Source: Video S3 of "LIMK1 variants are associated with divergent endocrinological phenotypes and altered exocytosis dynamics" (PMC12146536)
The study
The authors examine two de novo missense variants of LIM kinase 1 (LIMK1), which phosphorylates the actin regulator cofilin, in patient cells and in rat insulinoma INS-1 cells, which release insulin when stimulated with glucose. INS-1 lines stably express wild-type, G511A or A43T human LIMK1.

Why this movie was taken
It gives a close-up of exocytosis, probably in the A43T line, for comparison with the other lines. Cells were transfected with NPY-pHluorin, a vesicle cargo tagged with a pH-sensitive GFP that is quenched at acidic pH and fluoresces at higher pH. A red NPY-sfCherry3c was also transfected; whether it is displayed is unsure. TIRF imaging, one frame per 0.2 s, single panel. Printed clock 0 to 75 s; about 15 s in low KRB (1.5 mM glucose, 5.4 mM KCl), then 60 s in high KRB (16.7 mM glucose, 40 mM KCl), as labelled. Scale bar 1 µm.

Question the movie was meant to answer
In cells expressing this LIMK1 construct, when do exocytotic events appear relative to the buffer change, and how bright and long-lasting are they?

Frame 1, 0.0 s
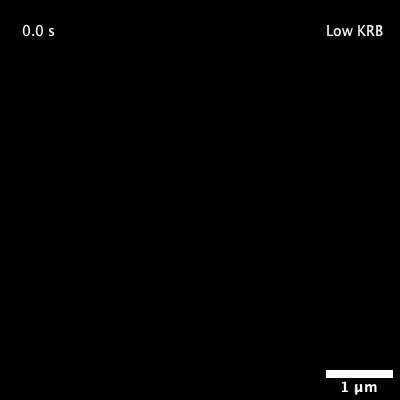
The INS-1 beta-like cell stores insulin in dense-core granules, whose acidic lumen (about pH 5.5 in other work) keeps the cargo NPY-pHluorin quenched. In low glucose, open K-ATP channels hold the membrane near rest, voltage-gated calcium channels stay mostly shut, and docked granules wait on partly assembled SNAREs. High glucose closes K-ATP channels over minutes, whereas 40 mM KCl depolarises the membrane almost at once, so the coming high KRB should test mainly granules already at or near the membrane. When calcium triggers fusion, the pore lets protons out and pHluorin lights up; the spot then fades as cargo escapes, or if the pore recloses and the granule reacidifies. LIMK1 could matter here because phosphorylating cofilin slows actin severing, and cortical actin can both block granules and help drive release. This cell line probably carries the A43T variant.

At present the cell is in low KRB and this patch of membrane, about 6 µm across, shows no signal, so no granule here is visibly open to the outside. Darkness does not mean granules are absent: docked, acidic ones would be invisible, and the display contrast may also hide a weak resting signal. NPY-sfCherry3c, which would be expected to mark intact granules, is not evident either.

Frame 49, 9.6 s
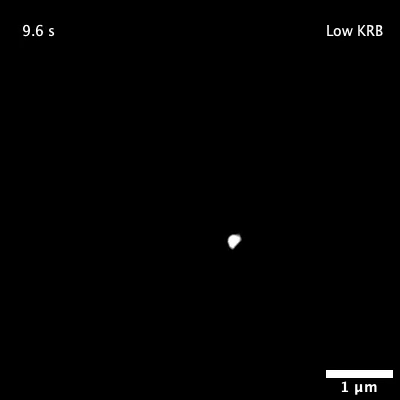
One granule site has become fluorescent while the cell is still in low KRB, about 5 s before the labelled switch, so this is probably unstimulated fusion. In INS-1 cells, brief local calcium entry or a spontaneously zippering SNARE complex can occasionally fuse a primed granule at rest. NPY-pHluorin first appears there at 3.6 s, comes and goes from frame to frame, is already intense in some frames by 5.0 to 6.2 s, and stays lit in every frame from 7.8 s to 9.6 s. It remains within about 0.1 µm, as expected for cargo held in a docked granule.

A wide pore should neutralise the lumen within one or two frames, so this intermittent start lasting about 4 s hints at a narrow or flickering pore. A faint signal crossing a harsh display threshold would also blink, and movement deeper into the TIRF field without fusion could contribute. No spreading halo shows cargo escaping yet. A second site flickers faintly at 1.6, 2.4 and 8.0 s and is dark at 9.6 s, too small and brief to call fusion. One event cannot be attributed to the LIMK1 variant.

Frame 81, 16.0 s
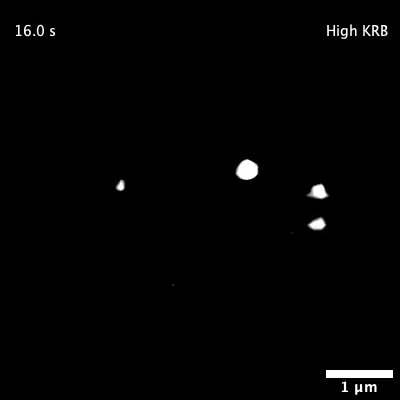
Depolarisation has probably begun to trigger fusion at several granules: within about 1 s of the high KRB label, four separate sites have lit up, against one during the whole low-KRB period. The site farthest from the others was already faint at 15.0 s and one of the neighbouring pair at 15.2 s, and both strengthened over the next few frames. The brightest granule appeared abruptly at 15.8 s and the second of the pair at 16.0 s. That speed fits 40 mM KCl opening voltage-gated calcium channels beside primed, docked granules, where calcium-bound synaptotagmin would complete SNARE zippering. Glucose metabolism would be too slow. The sites differ in signal, perhaps through cargo load, pore opening or time since fusion, though the display is saturated.

The earlier granule stayed fixed and slowly brightened until 13.8 s, then faded over about 0.8 s and was dark by 15.0 s. It had been lit without a break for about 7 s, so it retained its cargo, again suggesting a restricted pore. The fade began before the buffer label changed and took several frames, which argues against a sudden focus jump at the exchange. Cargo leaking out, reacidification, or the granule backing away from the membrane could each explain it.

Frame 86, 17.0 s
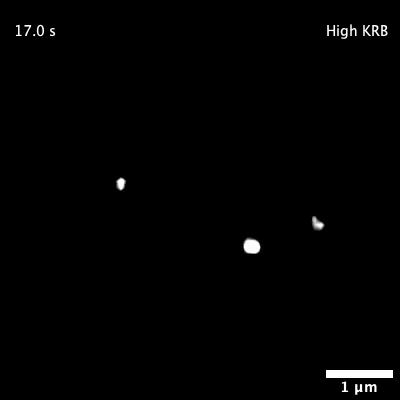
Depolarisation is now driving fusion granule by granule, and two granules have already finished. The brightest one was lit from 15.8 to 16.2 s and dark at 16.4 s, while the upper of the neighbouring pair was bright only at 16.0 s. Both lost signal within 0.2 s, whereas reacidification after pore closure typically takes seconds, so their pores probably dilated and soluble NPY diffused away. The high-contrast display would hide a dilute halo.

A new signal about 1 µm from its nearest lit neighbour was dark at 16.6 s, weak at 16.8 s and intense at 17.0 s. This abrupt rise, unlike the slow unstimulated one, fits rapid lumen neutralisation. It lies only about 0.25 µm from where the unstimulated granule went dark 2 s earlier, so it could be a neighbour docked at the same place or the same granule opening again more widely. Granules are thus fusing out of step, probably because local calcium and SNARE readiness differ.

The other two sites persist but brighten and dim between frames. A flickering pore is possible, but so are granule motion and noise near the display threshold, so my earlier suggestion of fusion at all four sites is less secure.

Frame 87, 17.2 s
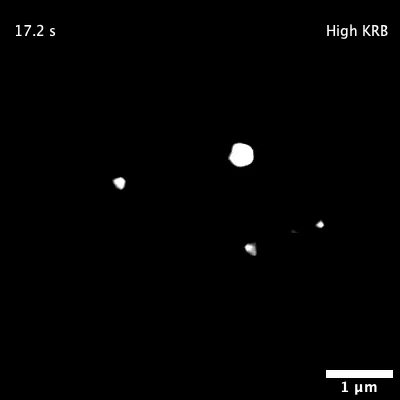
Another granule has probably just fused: a site about 1.4 µm from the fading granule was dark at 17.0 s and is now the most intense in the patch. Appearance within one 0.2 s frame fits a pore wide enough to let protons escape and NPY-pHluorin unquench almost at once. Its apparent width, nearly 0.4 µm, probably reflects high signal on a saturated display, from a large cargo load or early cargo spread, so it does not measure granule size. It sits about 0.25 µm from the granule that was brightest at 16.0 s and dark by 16.4 s. A second granule docked beside the first is likely, although the same granule relighting cannot be excluded.

Meanwhile, the granule that became intense at 17.0 s has lost most of its signal but is not yet dark. A fall this fast again favours NPY escape over reacidification, though the remnant suggests that some cargo is still leaving or held in the core.

The two persistent sites stay lit with only small fluctuations, so they have not visibly released their cargo. A very faint spot between the fading granule and one of these is too weak to call fusion.

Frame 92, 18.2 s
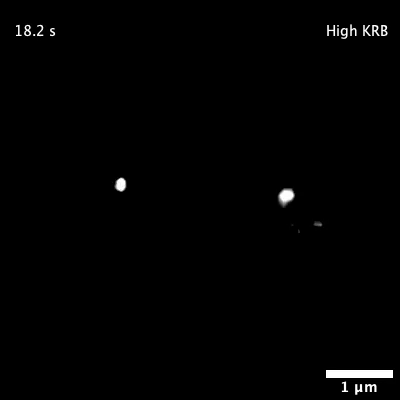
Two granules have completed their release, and another has probably just begun. The brightest granule stayed intense at 17.4 s and was dark at 17.6 s, so its NPY-pHluorin signal lasted less than 0.6 s. The granule already fading at 17.2 s was dark by 17.4 s. Such short events again favour rapid pore expansion and cargo escape over reacidification, although no spreading halo is resolved.

A different site, about 0.6 µm from the persistent granule nearest it, was dark at 18.0 s and bright at 18.2 s, consistent with another primed granule fusing as depolarisation continues. One frame cannot yet show whether it will empty.

The two persistent sites dimmed together at 17.8 s and recovered by 18.0 s. Pores on granules this far apart would hardly close in step, so a brief focus or illumination change is likelier, weakening my flickering-pore suggestion. By 18.2 s only one had dimmed again, so granule-specific motion or noise may also contribute.

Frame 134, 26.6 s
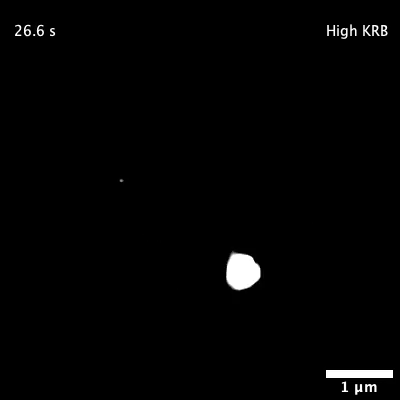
The depolarised cell is still fusing granules about 11 s into the high KRB label. The signal at 18.2 s was dark by 18.4 s, so it emptied within about a frame. A granule about 0.8 µm from the farthest persistent site then lit abruptly at 21.2 s, grew to about 0.36 µm by 21.4 s and was dark at 21.6 s. The same spot, within 0.05 µm, lit again at 23.8 and 24.0 s. Two granules using one release site would explain this, as would one granule whose pore closed and reopened after its lumen had reacidified; NPY-pHluorin alone cannot tell them apart. The newest signal, at another site and dark at 26.4 s, is the widest so far at about 0.55 µm. That breadth probably reflects a large cargo load or NPY-pHluorin beginning to spread, widened by display saturation; two granules fusing close together is also possible. Sustained calcium entry may now be recruiting less-ready granules.

One persistent granule faded unevenly from about 19 to 24 s to a weak, intermittent remnant. This gradual loss fits slow reacidification after pore closure, slow leakage or bleaching. The other persistent site weakened from 18 s, flickered until 23.8 s and is now dark, so its fusion remains unproven.

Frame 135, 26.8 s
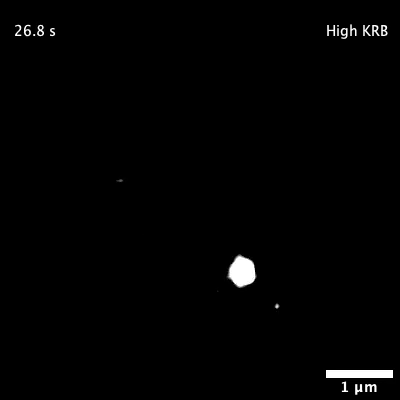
The large, recently fused granule is probably starting to lose cargo: its NPY-pHluorin signal stays saturated, but its bright area has shrunk by roughly a third, to about 0.4 to 0.5 µm across. On this display a smaller area means that less of the signal exceeds the white level, not that the granule has shrunk. The signal has drawn in on most sides and the shoulder on one flank is gone. This fits cargo that had spread just beyond the pore now diluting away, though a second, weaker granule there may have emptied. A 0.2 s drop is too early for typical reacidification, but one interval cannot exclude focus or noise.

A small new spot about 0.7 µm away could be a granule starting to fuse, escaped cargo crossing the display threshold, or noise. An even fainter speck nearby is too weak to interpret. The persistent granule's remnant has dimmed slightly, within its usual flicker.

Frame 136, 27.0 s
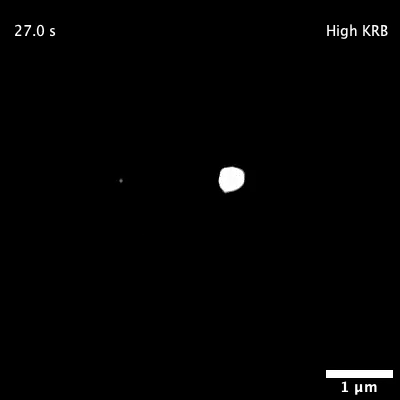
The large granule has probably finished releasing its cargo, and a granule about 1.4 µm away has probably just fused. The first was still saturated at 26.8 s and is dark at 27.0 s, which supports reading its earlier shrinkage as the start of NPY-pHluorin loss. Because it was dark at 26.4 s, its signal lasted less than 0.6 s, again favouring pore dilation and cargo escape over reacidification. The clipped display probably makes the final drop look more abrupt than it was.

The second site went from dark to saturated, about 0.4 µm across, within one frame, as expected for rapid lumen neutralisation. It lies about 0.3 to 0.4 µm from the two strong fusions of 15.8 and 17.2 s, so this small stretch of membrane has now been active three times. One granule moving between the two current sites would need about 7 µm/s, far too fast, so their timing is probably coincidental. The unchanged remnant of the persistent granule argues against a focus change.

The small neighbouring spot vanished too, so it was more likely noise or briefly escaped cargo than a sustained fusion.

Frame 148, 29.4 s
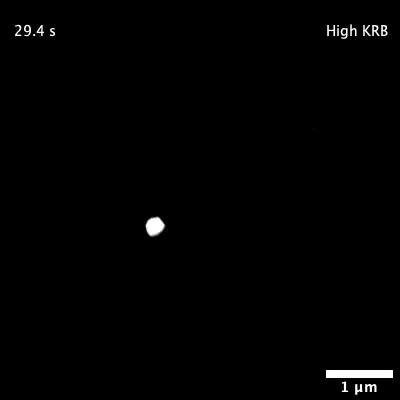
The depolarised cell has emptied one granule and, about 14 s into the high KRB label, has probably fused another. The granule that lit at 27.0 s had a smaller signal at 27.2 s and was dark by 27.4 s, so its NPY-pHluorin signal lasted less than 0.6 s, again favouring rapid pore dilation and cargo escape over slower reacidification. A site about 1.3 µm away was dark at 29.2 s and is saturated at 29.4 s, about 0.3 µm wide, so its lumen was neutralised within one frame, as expected for a wide-enough pore.

This is the third strong signal at exactly this spot, after those beginning at 21.2 and 23.8 s. Gaps of about 2.5 and 5.5 s could allow a new or neighbouring granule to use the same release site, where calcium channels and SNAREs may be concentrated; repeated opening of one granule is also possible.

Between the two current events the patch held only a few faint specks, too weak to call fusion. Fusion therefore remains sparse and asynchronous, as expected if few granules here are ready at any moment.

The persistent granule's remnant was barely detectable at 27.4 s and gone by 28.2 s, completing its slow decline; reacidification, leakage and bleaching remain possible.

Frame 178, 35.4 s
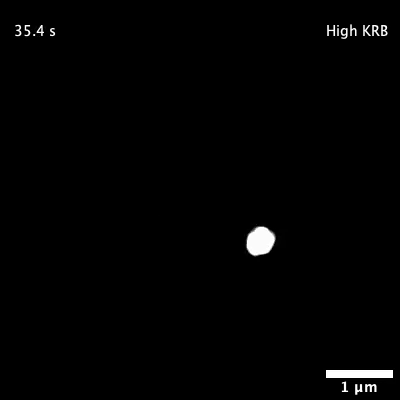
The cell, about 20 s into the high KRB label, is still releasing granules, now often at places used before. The granule that lit at 29.4 s stayed bright until 30.0 s and was dark at 30.2 s, so its NPY-pHluorin signal lasted about 0.8 s. Two more lit while it was open: one at 29.6 s, about 0.1 µm from the 27.0 s site and dark by 30.0 s, and a smaller one about 0.33 µm from the open granule, which vanished with it at 30.2 s. Such closely timed neighbours could share local calcium; fusion of one granule onto another is possible at the shorter distance but is not shown.

That smaller neighbour's site, within about 0.1 µm, fused strongly again. It was weak at 33.4 s, saturated at about 0.4 µm from 33.6 to 34.2 s, and dark at 34.4 s. This rise, hold and sudden drop suggests a briefly restricted pore or retained core, then dilation and cargo escape.

A different site about 1.4 µm away was dark at 35.2 s and is saturated at 35.4 s, about 0.45 µm wide, so its lumen was neutralised within a frame. Fusion this late suggests that calcium entry persists. New granules may reach these sites by slower priming or delivery through cortical actin, where LIMK1-cofilin could act, but granules are invisible here until they fuse.

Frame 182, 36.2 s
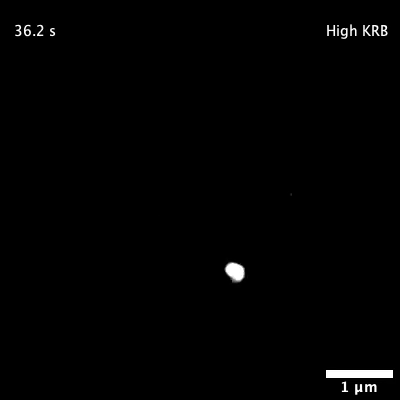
The latest granule has probably emptied through a wide pore, and another has probably begun fusing about 0.6 µm away. The first granule's saturated NPY-pHluorin area widened from about 0.45 to 0.5 µm by 35.6 s, with a faint extension on one side, then collapsed to a weak remnant at 35.8 s and was dark at 36.0 s. Expansion followed by abrupt loss fits cargo spilling past the pore and diluting. Continued unquenching would also enlarge the clipped area, but reacidification would not normally be this quick. The whole signal lasted about 0.6 s.

The patch was silent at 36.0 s, and the new site was saturated at 36.2 s, about 0.3 µm wide, as expected for rapid lumen neutralisation. It is too far away, after a dark frame, to be the same granule moving. It does lie within about 0.1 µm of the large granule that emptied at 26.8 s, another case of a place being used twice. With several such repeats, favoured release sites look more likely than chance, although a retained granule reopening would look the same in this channel.

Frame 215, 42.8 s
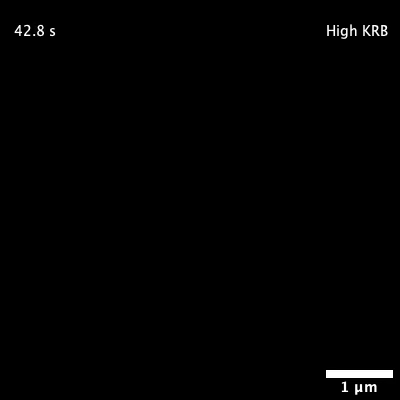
The depolarised cell has released several more granules, leaving the patch silent about 27 s into the high KRB label. The granule lit at 36.2 s was bright through 36.4 s, weak at 36.6 s and dark at 36.8 s, so its NPY-pHluorin signal lasted about 0.6 s, again favouring cargo escape over reacidification. A small, unsteady signal at 37.4 to 38.2 s came and went at another place and is only a possible fusion.

A granule then lit at 40.4 s, was saturated and about 0.3 µm wide at 40.6 s, and was dark by 40.8 s. It used the same spot as the signals from 21.2, 23.8 and 29.4 s. A weaker signal appeared at the same moment near the 29.6 s site, so these two places have now been active together twice; a shared calcium rise could do this.

A third site was small and dim at 41.6 s, about 0.33 µm wide and saturated at 41.8 s, and dark at 42.0 s, so the dim signal was the start of a brief fusion. It lies about 0.1 µm from the 18.2 s site. A fourth was saturated only at 42.6 s, close to the unsteady 37.4 s signal.

Release thus continues, largely at places already used, probably paced by priming or by supply of granules to those sites.

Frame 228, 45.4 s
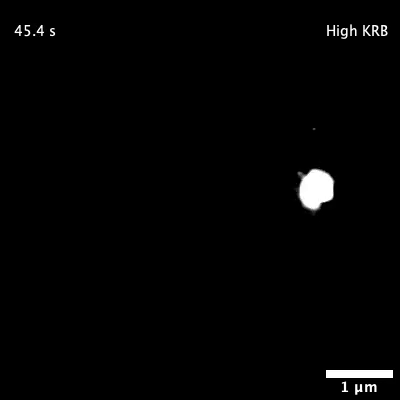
The depolarised cell has probably fused another heavily loaded granule, about 30 s into the high KRB label. Its site was dark at 45.2 s and is saturated with NPY-pHluorin at 45.4 s, about 0.5 by 0.6 µm and the largest signal so far. The patch had been almost silent since 42.6 s. Reaching this size within one frame fits rapid lumen neutralisation through an open pore. Late fusion can therefore give a signal as large as early fusion, suggesting that the granules still available carry plenty of cargo.

The site is within about 0.06 µm of the granule that flashed for a single frame at 16.0 s. A fresh granule arriving at the same release site in the intervening 29 s would explain the larger signal well.

Free NPY-sized peptide should diffuse several micrometres within one 0.2 s frame, so this compact signal probably comes mostly from cargo still in the granule or its slowly dissolving core, broadened by optical blur and clipping. The uneven outline, with a notch and faint extensions, could mean some cargo is already leaving, or that two adjacent granules fused together. A speck about 0.9 µm away has flashed at this same point since low KRB and is too weak to call fusion.

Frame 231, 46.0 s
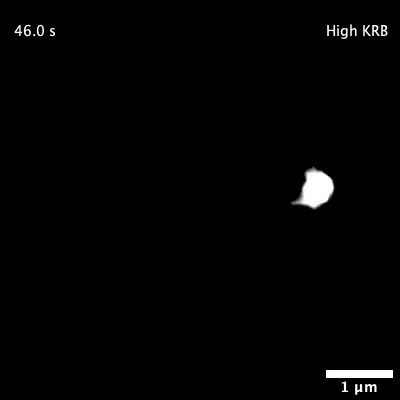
The large granule is still holding most of its NPY-pHluorin. Its signal has stayed saturated for four frames, about 0.8 s, longer than most fusions soon after depolarisation. The clipped area kept growing slightly until 45.8 s, by about 15%, then shrank by roughly a quarter at 46.0 s, mostly on one flank. Because free cargo would disperse within a frame, the hold suggests a restricted pore or a slowly dissolving core, and the shrinkage may be the start of cargo loss. Reacidification is not excluded, and clipping hides how much signal was lost.

Signal keeps changing on that same flank: a bright spot about 0.9 µm away and a fainter one nearer at 45.6 s only, then a lobe and a short tail against the granule. This could be escaping cargo crossing the display threshold, although the brighter spot is also compatible with a very brief neighbouring fusion or noise.

The notch seen at 45.4 s had filled by 45.6 s and the outline keeps shifting, which weakens my suggestion of two adjacent granules.

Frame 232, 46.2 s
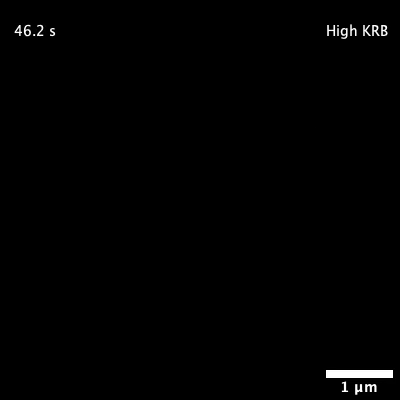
The large granule has probably released its remaining NPY-pHluorin suddenly. Its signal was still saturated at 46.0 s and is completely dark at 46.2 s, with no remnant at the site and no halo around it. Reacidification after pore closure is normally too slow for this. A pore that was restricted and then dilated fits better, letting the remaining cargo, or the whole core, escape and disperse within a frame.

The abrupt end makes a slowly dissolving core less likely, because it should have left a fading tail. The narrow display range could still turn a moderate drop into apparent extinction, and with no other lit granule as a reference, a brief focus change is not excluded.

The signal lasted about 0.8 s from start to finish. In other work, human beta cells stimulated with potassium held NPY for 0.87 s on average when the pore was initially restricted [PMC6557626], so this granule's hold is of ordinary length. The faint tail vanished with the granule, as expected if it was escaping cargo. No other granule is visibly fusing in this patch.

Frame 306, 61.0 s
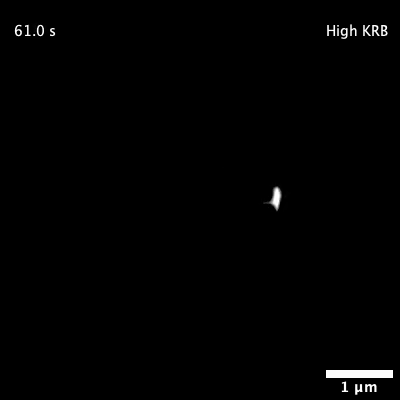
The depolarised cell is still releasing granules about 46 s into the high KRB label, but with longer silent gaps, from 46.2 to 49.6 s and from 52.8 to 60.6 s. Calcium entry probably remains sufficient for fusion, although some voltage-gated channels may have inactivated and fewer ready granules may be left. A granule flashed at 50.0 s near the sites active at 27.0 and 29.6 s. Another, about 0.4 µm away, was small at 51.0 s, grew to about 0.4 µm by 51.6 s, and was dark at 52.0 s. Its NPY-pHluorin signal lasted about 1 s and ended within a frame, which fits pore dilation and cargo escape better than reacidification. A small, brief signal at 52.4 and 52.6 s may be a further fusion.

A new granule, about 1 µm from the 51.0 s site, is probably now fusing, at the same place as the brief fusion of 41.6 s. It was barely detectable at 60.8 s. Its signal is bright but small, about 0.15 by 0.35 µm, with a thin side extension. This could be a smaller cargo load, a partly open pore, or a granule already emptying. The narrow shape, finer than optical blur normally allows, reflects display clipping and is not evidence of a membrane tubule.

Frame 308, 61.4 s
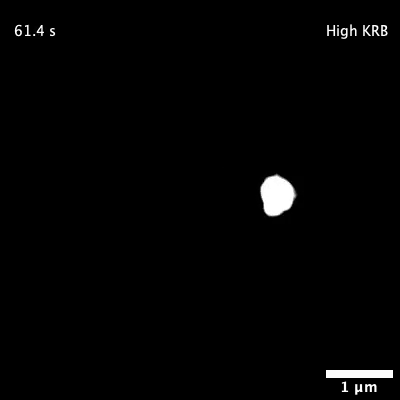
The granule is in the opening phase of fusion, and most of its NPY-pHluorin is still becoming visible, which rules out my suggestions that it was emptying or carried a small load. Its saturated area grew from about 0.15 by 0.35 µm at 61.0 s to nearly 0.5 µm across at 61.2 s, then to about 0.5 by 0.6 µm at 61.4 s, among the largest signals in this patch and centred on nearly the same place.

The steep first step fits protons leaving through the new pore. The weak start could mean that fusion began late in that frame's exposure, but the trace already present at 60.8 s, if it is real signal, suggests a very narrow pore for the first 0.2 s or so. The smaller second step, roughly a third more area, suggests that neutralisation was unfinished, the pore was widening, or cargo was beginning to spill, mainly on one flank. A neighbouring granule fusing there is also possible, and clipping hides the true brightness. Well-loaded granules therefore remain able to fuse about 46 s into the high KRB label.

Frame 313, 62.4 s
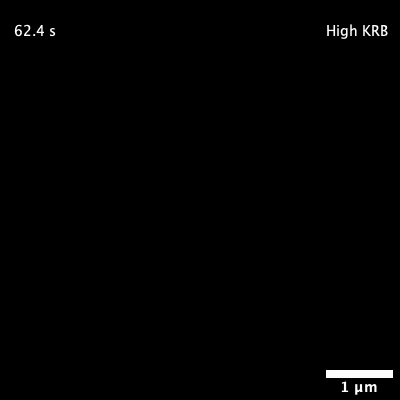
The granule has probably completed release in two phases, holding its NPY-pHluorin for most of a second and then losing it within about 0.4 s. Its saturated area stayed near 0.5 by 0.6 µm from 61.4 to 62.0 s, so neutralisation was probably almost complete by 61.4 s. It then shrank by about 40% by 62.2 s and was dark at 62.4 s. The hold suggests a restricted pore or a slowly releasing core. The rapid end fits pore dilation and cargo escape better than reacidification, though a focus change is not excluded and clipping hides true brightness.

Small extensions appeared on different flanks from frame to frame, with a faint lobe at 62.0 s; these could be escaping cargo or threshold noise. The whole signal collapsed together, weakening my suggestion of a neighbouring fusion. The signal lasted about 1.4 s, the longest of the abrupt events here, and its hold-then-drop pattern resembles those beginning at 33.4, 45.4 and 51.0 s. No other granule here is visibly fusing.

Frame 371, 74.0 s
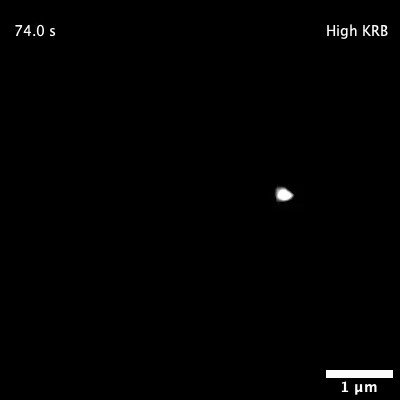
The depolarised cell has probably fused a granule about 59 s into the high KRB label, at a place it has used before. The site was dark at 73.8 s and is saturated with NPY-pHluorin at 74.0 s, in a compact area about 0.25 µm across. It lies within about 0.1 µm of the large signal that ended at 62.2 s, and of the brief one at 41.6 s. This could be a new granule docking at the same release site during the gap of nearly 12 s, a neighbour too close to resolve, or the earlier granule reopening after its pore closed and its lumen reacidified. The earlier site stayed dark throughout the gap, which makes a brief focus change less likely as the cause of its disappearance, but it no longer proves that all the cargo was lost.

As the granule of 61.0 s showed, a small area can simply be an early moment of fusion, so it does not reveal cargo load or pore width, and whether it empties is not yet known.

Apart from small specks, nothing lit between 62.4 and 73.8 s. With the gap of about 8 s before 61 s, this shows that fusion in this patch has become rarer. Fewer ready granules, slower delivery or weaker calcium entry could each be responsible, and nothing here implicates LIMK1-cofilin in it.

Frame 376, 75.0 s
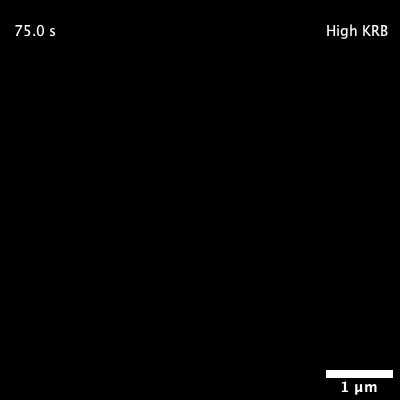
The granule went through a complete rise and fall of signal and probably emptied within about a second, ending the recording with this patch silent. Its saturated NPY-pHluorin area roughly tripled, from 0.25 µm across at 74.0 s to about 0.4 µm at 74.2 s, so the small signal was indeed an early moment, as protons left and the cargo unquenched. It held near 0.4 by 0.5 µm until 74.6 s, shrank by about a third by 74.8 s and was dark at 75.0 s. This rise-hold-drop sequence, seen several times since 33.4 s, again suggests a briefly restricted pore or retained core, then pore dilation and cargo escape. Faint changing extensions may be escaping cargo or noise; with no later frame, a focus change cannot be excluded.

Overall, probable fusions clustered within seconds of depolarisation, continued every few seconds until about 53 s, and then became rare. Many recurred at a few favoured places. Nearly all abrupt signals lasted between one frame and about a second; clipping prevents brightness comparison, and attributing this to LIMK1 needs the other lines.

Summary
INS-1 cells store NPY-pHluorin in acidic granules that stay dark until fusion lets protons out. In low KRB one granule blinked on from 3.6 s, brightened until 13.8 s and faded before 15.0 s, probably fusing without stimulation. Within about 1 s of the high KRB label (15.0 s), four sites were lit, and more lit at 17.0, 17.2 and 18.2 s. That speed fits potassium depolarisation opening calcium channels beside primed granules; glucose metabolism would be too slow. Further signals began at 21.2, 23.8, 26.6, 27.0, 29.4, 29.6, 33.4, 35.4, 36.2, 40.4, 41.6, 42.6, 45.4, 50.0, 51.0, 61.0 and 74.0 s, with weaker ones at 37.4 and 52.4 s. Fusion was thus fairly steady to about 53 s and then rare. Many signals recurred at places already used. Most ended abruptly, which fits pore dilation and cargo escape better than reacidification. Two sites lit near 15 s instead flickered and faded over about 9 to 13 s. The patch was silent at 75.0 s. Actin, calcium and LIMK1 activity were not visible.

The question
The movie answers this partly. Timing is clearest: one probable event came before the buffer change. After it, about nine sites or signals began in the first 10 s, six in each of the next two 10 s periods, four in the fourth, and one in each of the last two. Some early or weak signals may not be fusions. Duration is also fairly clear: abrupt signals lasted from one 0.2 s frame to 1.4 s, while the unstimulated and two early flickering sites lasted several seconds or more. Brightness is not answered, because the display is saturated; large signals at 26.6, 45.4 and 61.4 s show only that both earlier and later events could be strong. The paper's two companion close-ups, whose lines are not printed, contain signals lasting about 15 s and more than 40 s as well as some short ones, so this patch looks unusually brief. With one patch each, that cannot be credited to the LIMK1 variant.

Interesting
1. Fusion returned to the same places. One spot lit at 21.2, 23.8, 29.4 and 40.4 s, and others were shared by signals at 16.0 and 45.4 s, 26.6 and 36.2 s, and 41.6, 61.0 and 74.0 s. Signals starting within 0.15 µm of each other were about three times commoner than random placement in the same area would give. My confidence that sites are re-used is moderate to high, but low for the cause: new granules may dock at fixed release sites, neighbours may be too close to resolve, or one granule may reclose, reacidify and reopen. Tracking NPY-sfCherry3c would show whether each signal empties a granule and a new one arrives; brief acid pulses would test reopening, and mapping calcium channels would test for shared local calcium.

2. No abrupt signal before 29 s exceeded about 0.6 s, whereas those from 29.4, 33.4, 45.4, 51.0, 61.0 and 74.0 s lasted about 0.8 to 1.4 s, most with a rise, hold and drop. Later pores may dilate more slowly, perhaps restrained by actin. My confidence is low to moderate, since clipping can create a plateau, some late signals were also very brief, and about 0.9 s is ordinary for restricted pores in human beta cells [PMC6557626]. Raw intensity traces and cofilin or actin perturbation would test this.

3. The unstimulated granule blinked for about 4 s before staying lit, and then held its signal for about 7 s. Weak calcium may open a narrow pore that expands poorly, or the granule may simply have moved closer to the membrane and away again. My confidence is low, from one event. Imaging NPY-sfCherry3c alongside it and recording many resting events, with and without calcium channel block, would separate these.

